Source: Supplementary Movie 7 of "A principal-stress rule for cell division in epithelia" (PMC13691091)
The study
The authors grow epithelial cell sheets on soft, bead-coated gels, measure the forces cells exert on the gel (traction force microscopy), infer the stress inside the sheet, and test how stress relates to when and how cells divide.

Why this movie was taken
It extends the main work, done in MDCK cells, to another cell type, N/TERT1 human keratinocytes; no inhibitor is mentioned. Bottom left: phase contrast, with clock (h:min) and scale bar 80 µm. Top left: isotropic stress of the same field (colour scale -4000 to 4000 Pa.µm; red positive, tension; blue negative, compression). Top right: anisotropic stress, the difference between the two principal stresses divided by two (0 to 4000 Pa.µm; dark blue low, pale yellow high); red lines show principal stress orientation. Bottom right: colour bars. One frame every 15 min, clock 00:00 to 69:00. The methods give 10 min for keratinocytes, but the movie legend and clock agree on 15 min.

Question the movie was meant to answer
How do the cell layer and its isotropic and anisotropic stress, including stress orientation, behave over time in keratinocytes?

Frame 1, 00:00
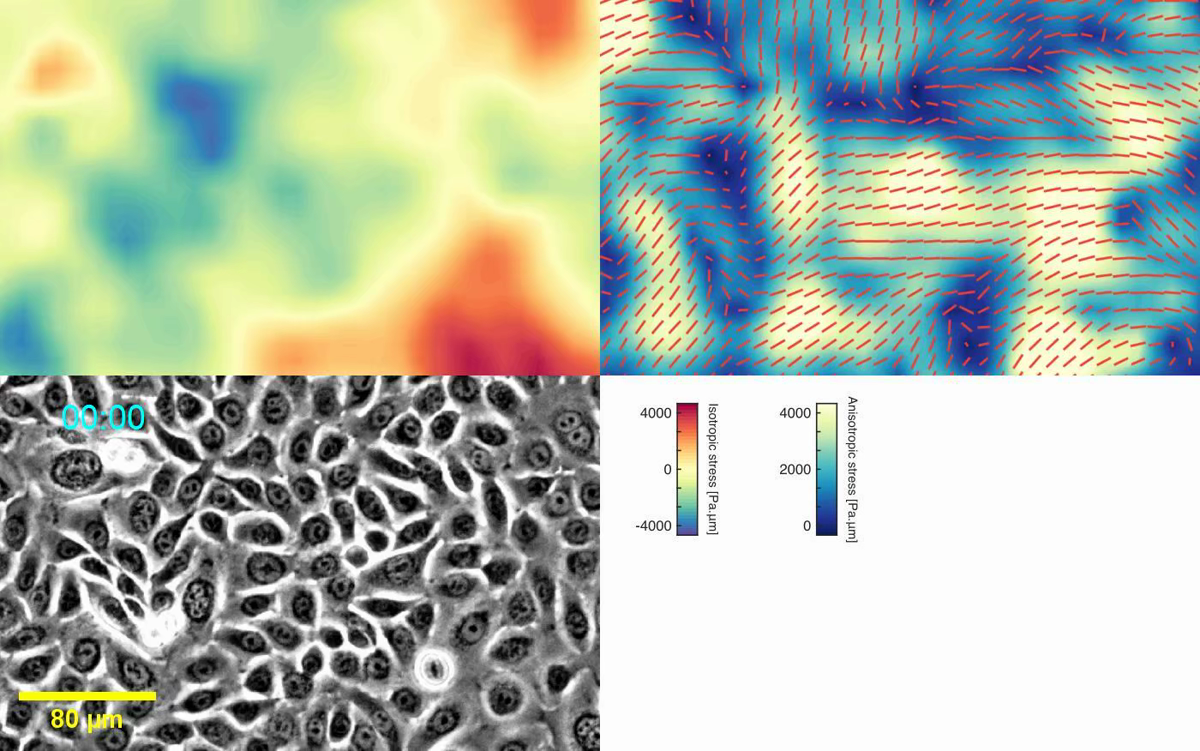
These N/TERT1 cells are immortalised human keratinocytes, and they work as a mechanically coupled sheet. In keratinocytes generally, actomyosin pulls on the substrate through integrin adhesions and on neighbours through cadherin junctions and desmosomes, which anchor keratin. Because forces must balance, the tractions on the gel let the authors infer the stress carried within the sheet: its isotropic part says whether cells are on average stretched or squeezed, its anisotropic part how directional the load is. The movie asks how both evolve as the layer develops, and whether the MDCK behaviour extends to keratinocytes.

The sheet is now nearly confluent but loosely packed and uneven. Small, often spindle-shaped cells with bright phase edges mix with a few large, flat cells with big nuclei, perhaps more differentiated or polyploid. One rounded cell with a dark centre is probably in mitosis, on the edge of a strongly tensile region; the bright clumps elsewhere may be rounded or dying cells.

The load is patchy: one corner is under strong tension, while slender, crowded cells on the opposite side are compressed. Anisotropy is already high, and stress orientation stays aligned across many cell diameters, turning abruptly in low-anisotropy pockets. Force is therefore transmitted well beyond single cells.

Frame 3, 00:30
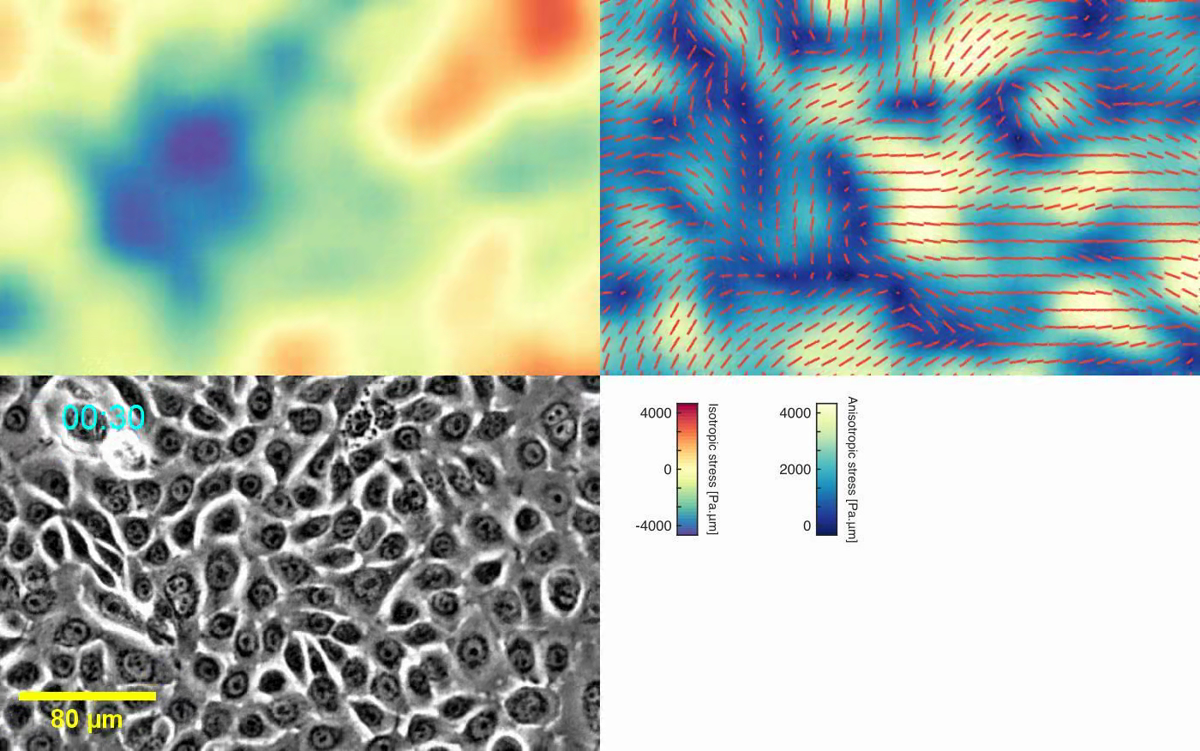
The rounded keratinocyte beside the tensile corner was indeed in mitosis. At 00:15 its chromatin had parted into two masses in an elongated bright body, and by 00:30 no rounded cell remained there, so the daughters have probably respread and rejoined the sheet.

The load has been redistributed within half an hour. Tension in that corner fell stepwise from about 4000 Pa.µm to weak values, while two compressed patches across the field deepened to about -4000 and merged. Both changes span many cells, so one division is unlikely to explain them. More probably, cells shifted their contractility and crawling, converging in one region and relaxing in another. Alignment persists on the less compressed side but has turned and weakened around the compression.

Turnover may add local disturbances: one cell now looks speckled and fragmented, possibly apoptotic, and a large flat cell has moved and gained a bright rim, suggesting partial retraction. The clump by the slender cells has dispersed, its fate unclear.

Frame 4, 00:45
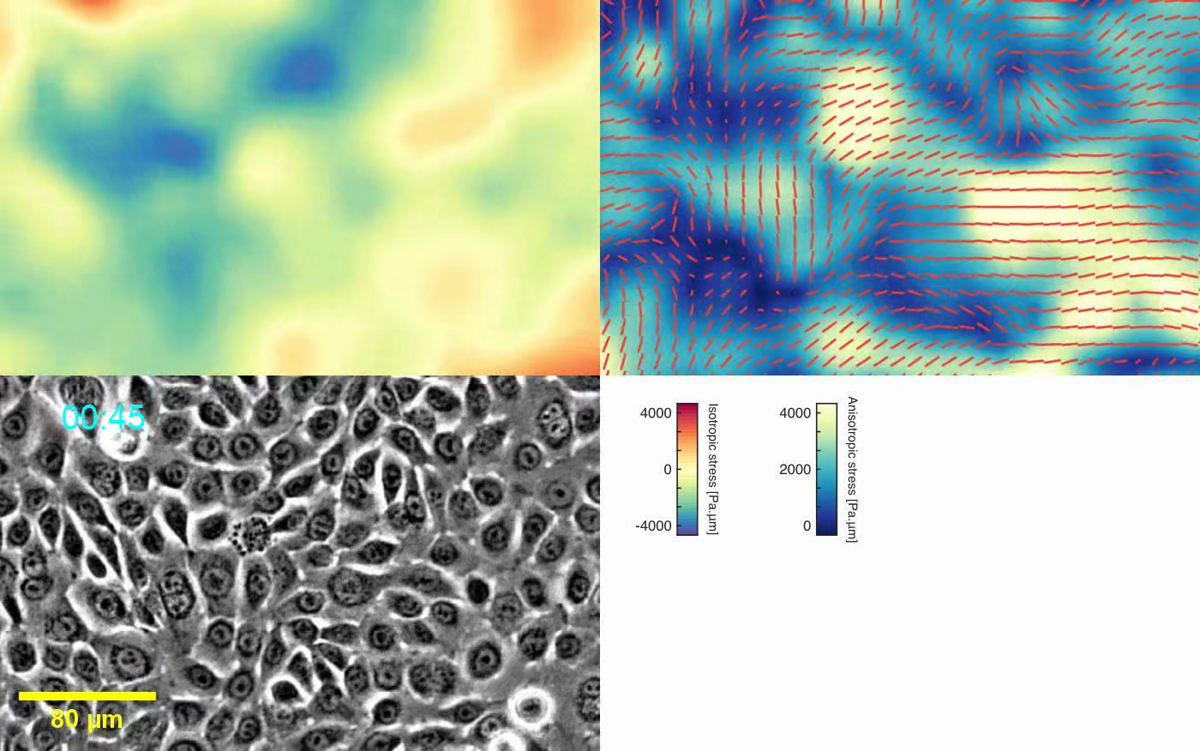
The sheet is relieving its strongest compression: the merged patch, near -4000 Pa.µm at 00:30, has weakened and broken into two milder foci, one of them newly strong farther from the slender cells. Strong tension at the opposite side also eased. The cells stay in contact throughout, so they are probably readjusting contractility and crawling rather than being replaced.

Directional load is more persistent than its magnitude. The large aligned domain keeps its orientation while its anisotropy peak shifts several cell diameters away from the compression. Beside it, a nearly perpendicular domain has strengthened, and orientation turns steeply between them.

A bright, rounded cell now sits where a large-nucleus cell lay, in weak tension. It may be entering mitosis, but no chromosomes are resolved, so a detaching cell is possible. The speckled body now appears about 90 µm away, too far for crawling; if it is the same one, it is probably loose apoptotic debris on top of the sheet, not a cell dying within it as I suggested.

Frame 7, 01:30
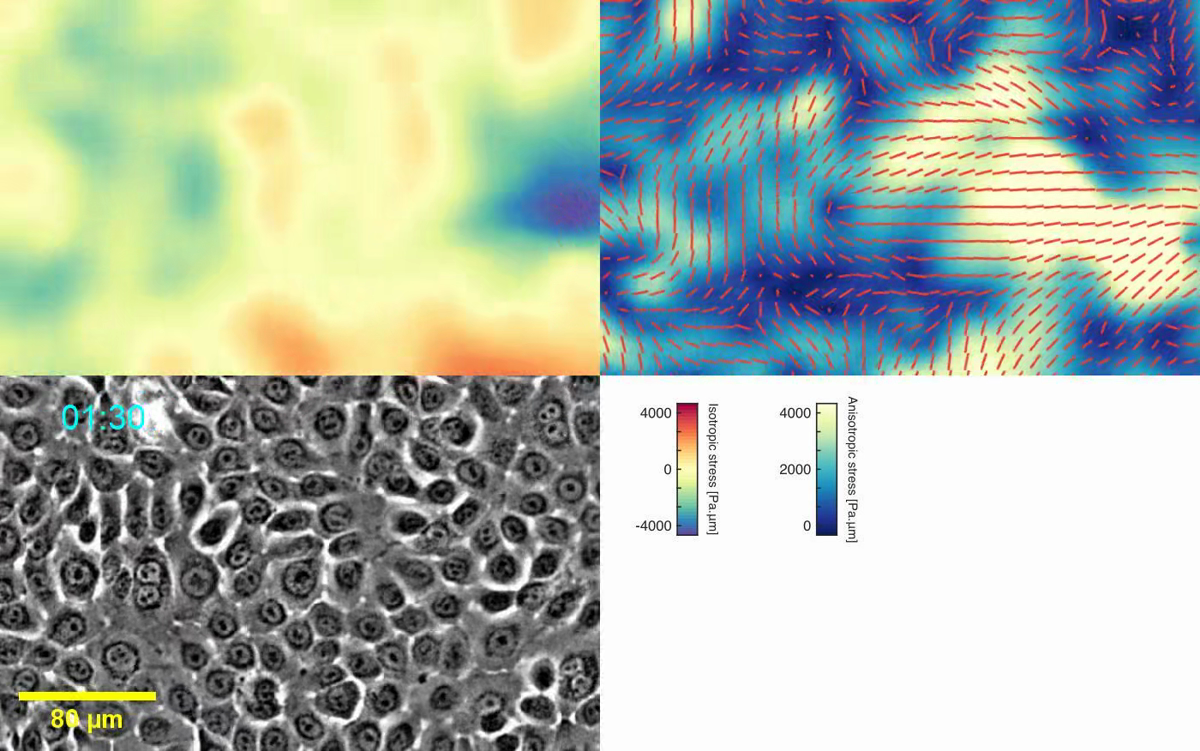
The keratinocytes have moved the main squeeze across the field. The compression near the slender cells fades by 01:15, while a new patch builds at the opposite margin and passes -4000 Pa.µm by 01:30; part of it may reflect uncertain inference at the field edge. Directional load is again steadier: the aligned domain persists, merges with the oblique peak beside it, and tilts at one end. Where it stays near zero isotropic stress, cells must be pulled along one axis and squeezed across the other, so low isotropic stress is not rest. Neighbours probably coordinate contractility and crawling.

The rounded keratinocyte was indeed mitotic: it elongates at 01:00, splits by 01:15, and two small daughters respread by 01:30. They separate roughly across the prevailing stress axis, in a mildly tensile area where anisotropy has fallen; one case sets no rule.

Several slender cells have shortened, including a tailed cell beside the last focus of the old compression, perhaps retracting.

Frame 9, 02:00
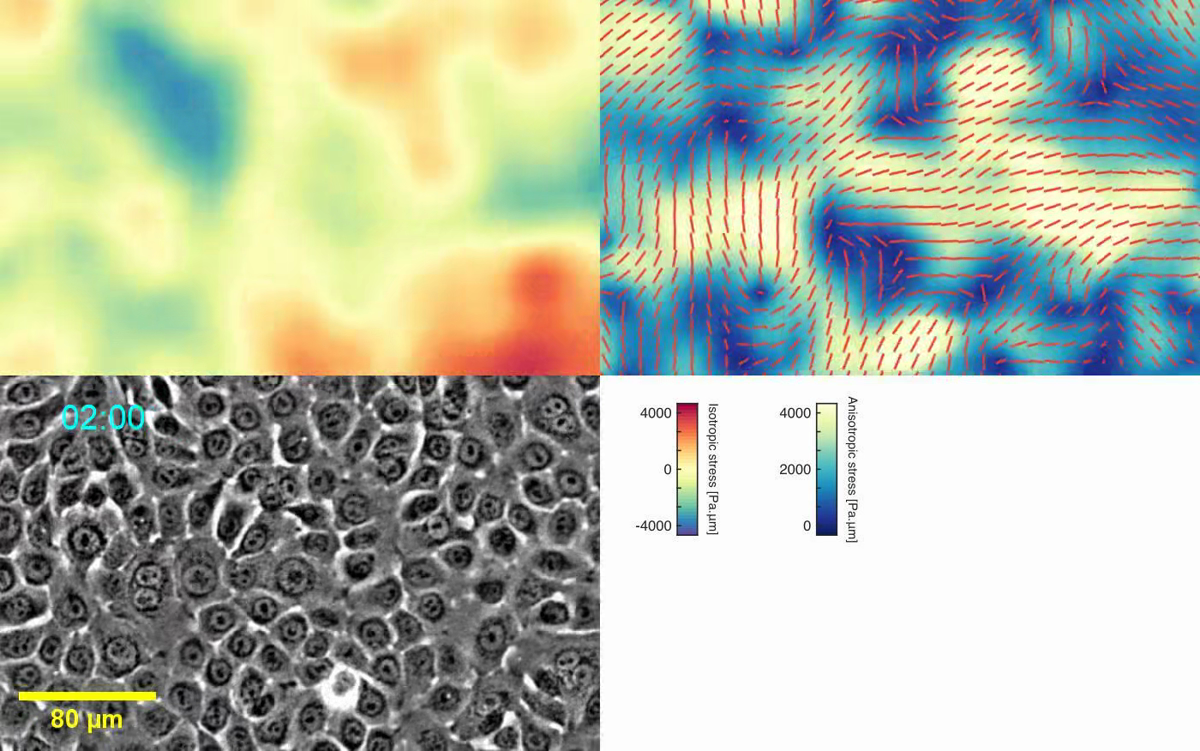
The keratinocytes are again relocating their squeeze. The compression at the margin fades from beyond -4000 Pa.µm to a weak remnant, while a new patch appears across the field by 01:45 and spreads to about -3000 over and beside the slender cells by 02:00. In the corner near the fading patch, tension climbs steadily towards 4000. Compression thus reappears near the slender cells within an hour, so my earlier "moved across the field" better describes a fluctuation than a one-way transfer. Shifting contractility and crawling remain the likely cause.

The perpendicular domain, which includes large-nucleus cells, rises to about 4000 Pa.µm of anisotropy near zero isotropic stress. The principal axes wrap around a low-anisotropy pocket that stays near the same boundary, resembling a nematic defect, so opposing directional loads coexist.

Another cell rounds up by 01:45, with a dark central bar suggesting a metaphase plate, and remains rounded at 02:00. It lies in mild tension, where anisotropy has risen across several neighbours; cause and effect are unresolved.

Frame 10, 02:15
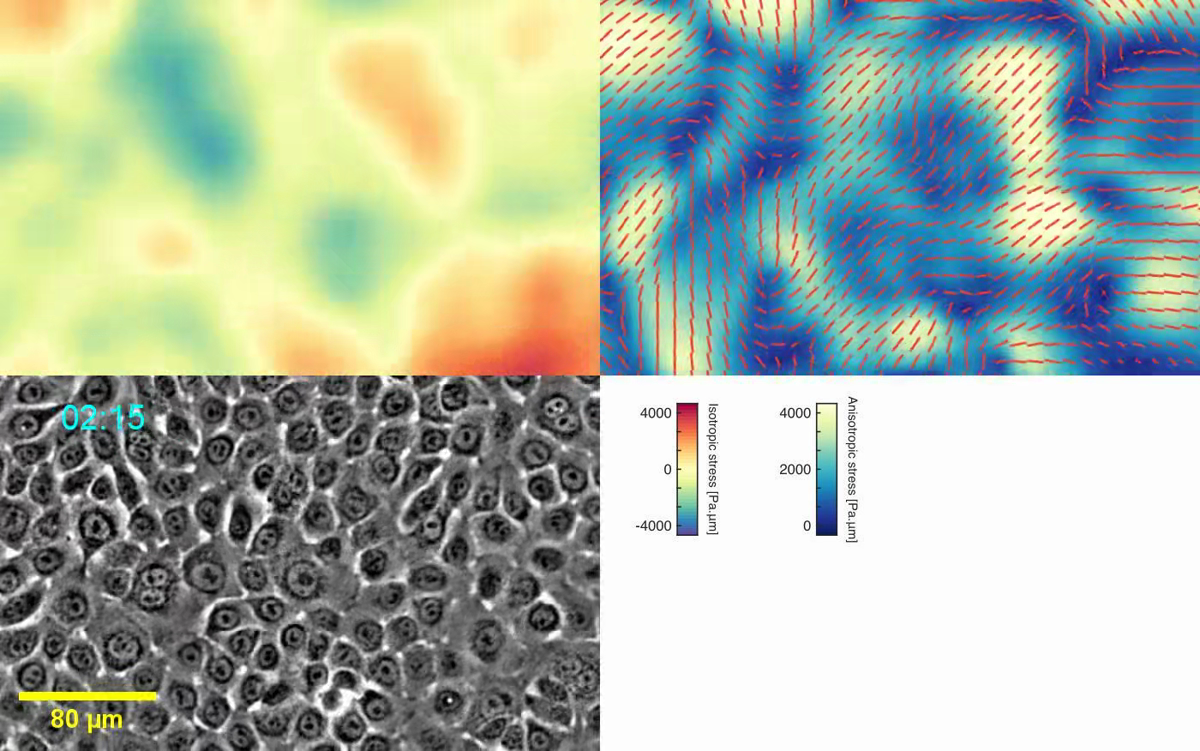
The keratinocytes have abruptly released much of their directional load. Anisotropy across the central aligned domain drops from about 4000 Pa.µm to 1000-2000, with a strong remnant on one side, and the perpendicular domain shrinks. Stress axes now run obliquely through the former low-anisotropy pocket, so the defect-like arrangement has largely dissolved there. This weakens my earlier claim that directional load is the steadier component: here the corner tension and the slender-cell compression persist, while alignment gives way within 15 minutes. Cells remain in contact and shift only a few micrometres, so changed contractility or adhesion is more likely than large-scale rearrangement, though one abrupt step could include inference noise.

The rounded cell has probably divided, as small, bright-bordered cells now occupy its place. Anisotropy there has fallen, and a new compressed focus, near -2000, appears two or three cell diameters away. The daughters may contribute locally, but the wider release extends too far to attribute to one division.

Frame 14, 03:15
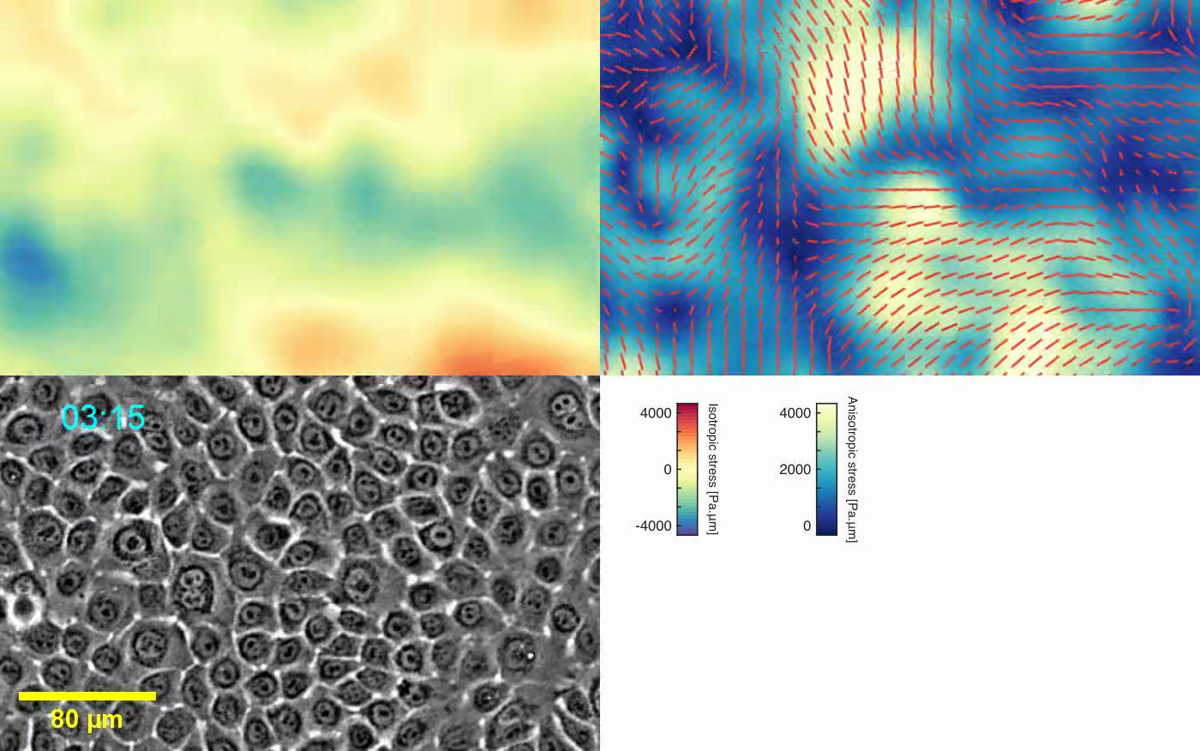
The keratinocytes are rebuilding directional load while drifting together. Alignment fragments further by 02:30, then recovers into a broad domain near 4000 Pa.µm by 03:15, turned closer to the drift direction; the 02:15 release was therefore transient. A nearly perpendicular domain persists beside it, across a low-anisotropy boundary.

Large-nucleus cells in the middle move about 20-35 µm in the hour, while one near the far margin barely moves, suggesting coordinated crawling with uneven resistance. Compression leaves the slender-cell region, which becomes mildly tensile, and forms a band from the centre to that margin. Crowding could contribute, but where the band overlaps the aligned domain, the greatest squeeze probably runs across the drift, so head-on convergence is not enough. Many slender cells now look polygonal.

At the opposite margin, a cell rounds by 02:45 and shows two dark masses by 03:00, probably separated chromosomes. Local compression deepens from mild to about -3500 only afterwards, as the daughters begin to respread; a link is possible, but stress inference is uncertain at the edge.

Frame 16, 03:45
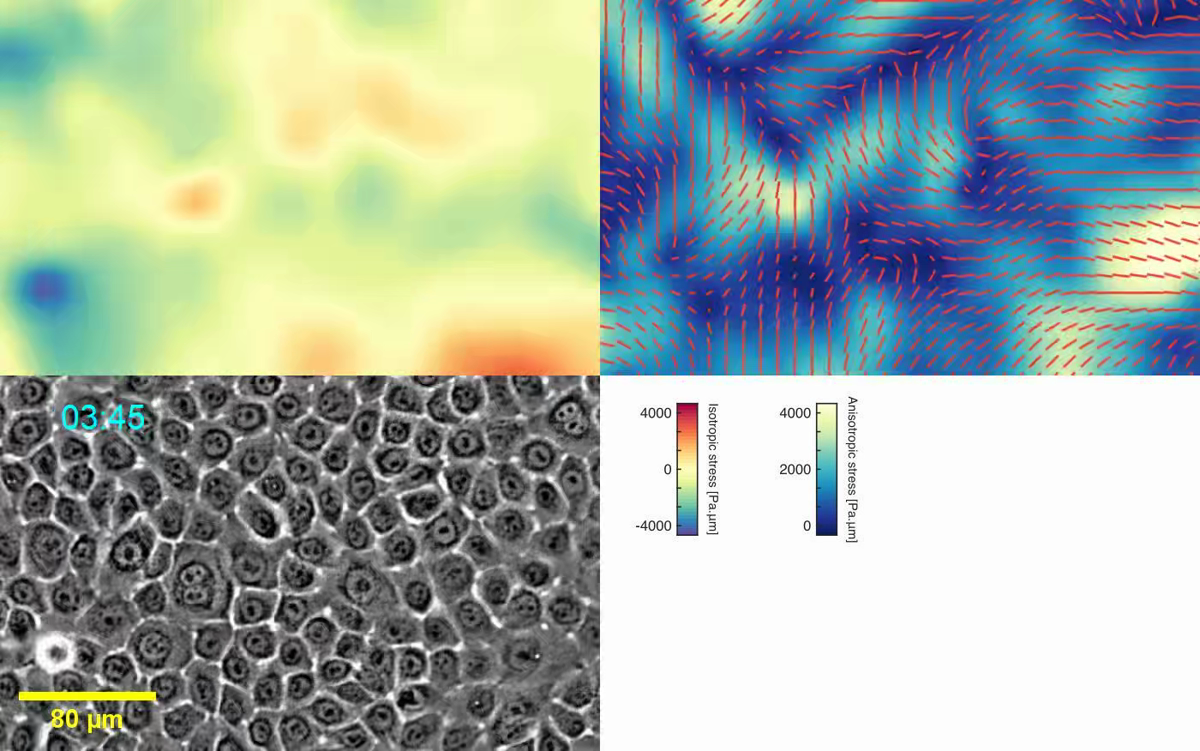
The keratinocytes lose directional load again as their drift slows. The aligned central domain breaks up by 03:30 and falls from about 4000 Pa.µm to mostly 2000 or less by 03:45, while large-nucleus cells nearby move only a few micrometres. Crawling may therefore have helped sustain that load. The perpendicular domain also weakens, and a new aligned peak forms at the far margin. The central compression fades, but the corner tension persists, so these components change partly independently.

At the opposite margin, compression sharpens past -4000 and its focus stays under a second cell, a larger dark neighbour of the earlier daughters, which rounds by 03:30 about 30 µm from their division and is bright by 03:45. It is probably entering mitosis, though it could be detaching. Compression was already near -3800 beside this cell at 03:15, so it preceded the rounding, but edge inference remains doubtful.

A large-nucleus cell near the centre lies under a new, small focus of tension and anisotropy, probably pulled by its neighbours.

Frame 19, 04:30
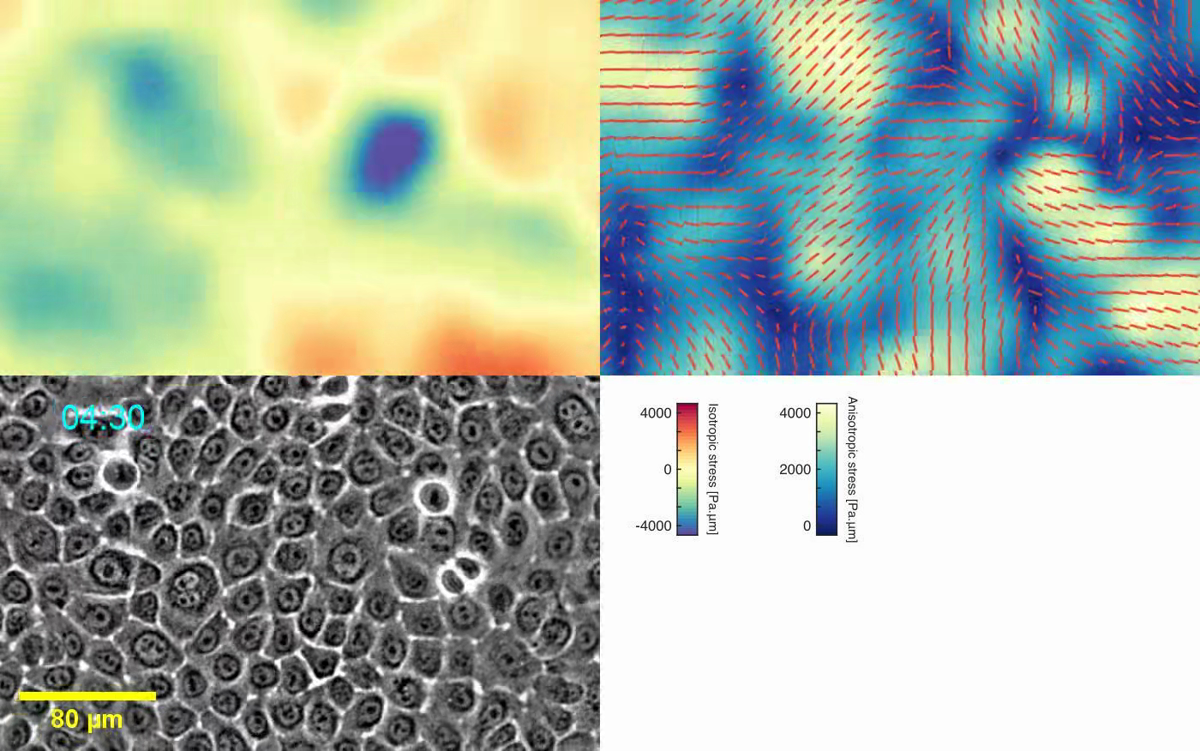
A cluster of keratinocyte divisions now coincides with an abrupt local squeeze. Two neighbouring cells round by 04:15 within or bordering a region whose mild tension had already broadened. By 04:30 one has split, while the other remains round. Compression beyond -4000 Pa.µm then appears within 15 minutes, centred about 30 µm from the round cell and 50 µm from the daughters. Rounding or daughter separation may push on neighbours, but converging crawlers could also cause it, and one frame cannot exclude inference noise.

A third cell rounds and apparently divides in near-neutral stress, and a fourth rounds beside existing compression, so no single stress sign accompanies rounding.

Directional load recovers broadly. It peaks beside the new compression, where the daughters separate at a steep angle to the stress axis. Large-nucleus cells move unequally and in different directions, weakening my suggestion that shared drift sustains alignment.

At the opposite margin, the second bright cell is irregular at 04:00, and from 04:15 two small cells lie side by side in its place as compression eases, so it has probably divided too.

